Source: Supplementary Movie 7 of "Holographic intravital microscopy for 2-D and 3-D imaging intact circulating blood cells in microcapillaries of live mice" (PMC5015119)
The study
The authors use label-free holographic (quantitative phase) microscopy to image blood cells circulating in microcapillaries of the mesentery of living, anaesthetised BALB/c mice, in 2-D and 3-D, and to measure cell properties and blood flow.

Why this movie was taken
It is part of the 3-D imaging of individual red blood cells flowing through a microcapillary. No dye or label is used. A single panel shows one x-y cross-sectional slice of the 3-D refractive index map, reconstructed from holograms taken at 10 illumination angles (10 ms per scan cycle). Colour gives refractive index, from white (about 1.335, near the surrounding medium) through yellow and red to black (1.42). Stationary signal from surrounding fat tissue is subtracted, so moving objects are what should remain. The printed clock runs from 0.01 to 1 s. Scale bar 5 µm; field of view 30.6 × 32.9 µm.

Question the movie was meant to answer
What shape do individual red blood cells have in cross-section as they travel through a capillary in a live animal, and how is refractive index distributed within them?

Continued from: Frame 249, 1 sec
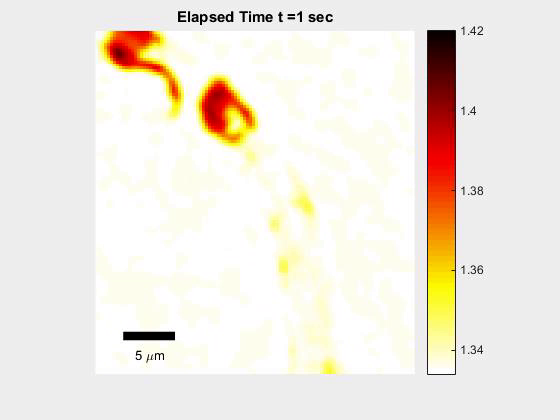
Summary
A mesenteric capillary carries red cells in single file, each bent by confinement and plasma shear into a slipper or cup with a closed front and a rear-facing plasma pocket. Spectrin-supported membrane with spare area permits this folding, as known from other work. Thirteen cells cross or enter the bend in one second (four in a first group, then nine), mostly at 200–350 µm/s. Between 0.14 and 0.22 s, a slower slipper gathers a pair behind it, and the pair packs to about 10 µm long. Flow then seems nearly to pause at 0.28–0.30 s, and plasma fills the lumen by 0.33 s. A new file bunches at 0.48–0.57 s, flows briskly at about 315 µm/s by 0.64 s, and thins to a lone seventh cell of this second group by 0.83 s. Cells slow near the exit, where the study's own 3-D outline of this capillary shows one unbranched tube growing deeper, while brief changes shared by the whole column suggest fluctuating pressure or resistance. At 0.96–1 s, the eighth cell slides past a fixed strip on the inner wall while the ninth approaches as a cup.

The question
Partly answered. In cross-section, these cells are folded and usually asymmetric rather than flat biconcave discs: 5–8 µm long, with two limbs around a rear pocket (0.55, 0.66, 1 s). A few approach symmetric parachutes (0.83, 0.96 s). In the study's 3-D rendering, the first cell is broader in depth than in the slice, so some cells may be curled discs cut edge-on. Cytoplasm mostly reads 1.37–1.40, around the 1.39 measured in resting BALB/c red cells (PMC4650620), and often above 1.41 in one limb or the front, while pockets fall close to the medium's index. Clear tumbling is not seen, although one cell near the exit at 0.48 s may have turned over. A single slice cannot separate membrane folding from tilt or roll, and pixels mixing thin rims with plasma lower their index, so uneven values do not prove uneven haemoglobin concentration.

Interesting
First, cells fall from about 300 µm/s in the bend to about 150 µm/s near the exit. Confidence in the slowing is high and in widening as its main cause moderate, because depth is the least sharply resolved direction. A curved strip on the inner wall there keeps one place and shape from 0.01 to 1 s, though its strength comes and goes; it is probably a wall structure, such as an endothelial bulge, or material held on the wall. Confidence in its position is high, in its identity low. Labelled endothelium would test it.

Second, neighbouring cells carry their dense limb on opposite sides of the same bend (0.55 s), so curvature alone does not set asymmetry. Entry position or cell-to-cell mechanical differences might. Confidence is moderate; following whole cells in 3-D through straight and curved segments would separate folding from roll.

Third, column speed rises and falls between about 110 and 400 µm/s within tens of milliseconds, and cells in view together usually change together (0.18, 0.57, 0.81 s). One second shows no clear rhythm, so heartbeat, breathing and downstream plugging remain open; an ECG-timed, longer recording would separate them. Small bodies of about 2 µm travel between the cells, perhaps platelets or red-cell edges; a fluorescent anti-GPIb antibody would test this.

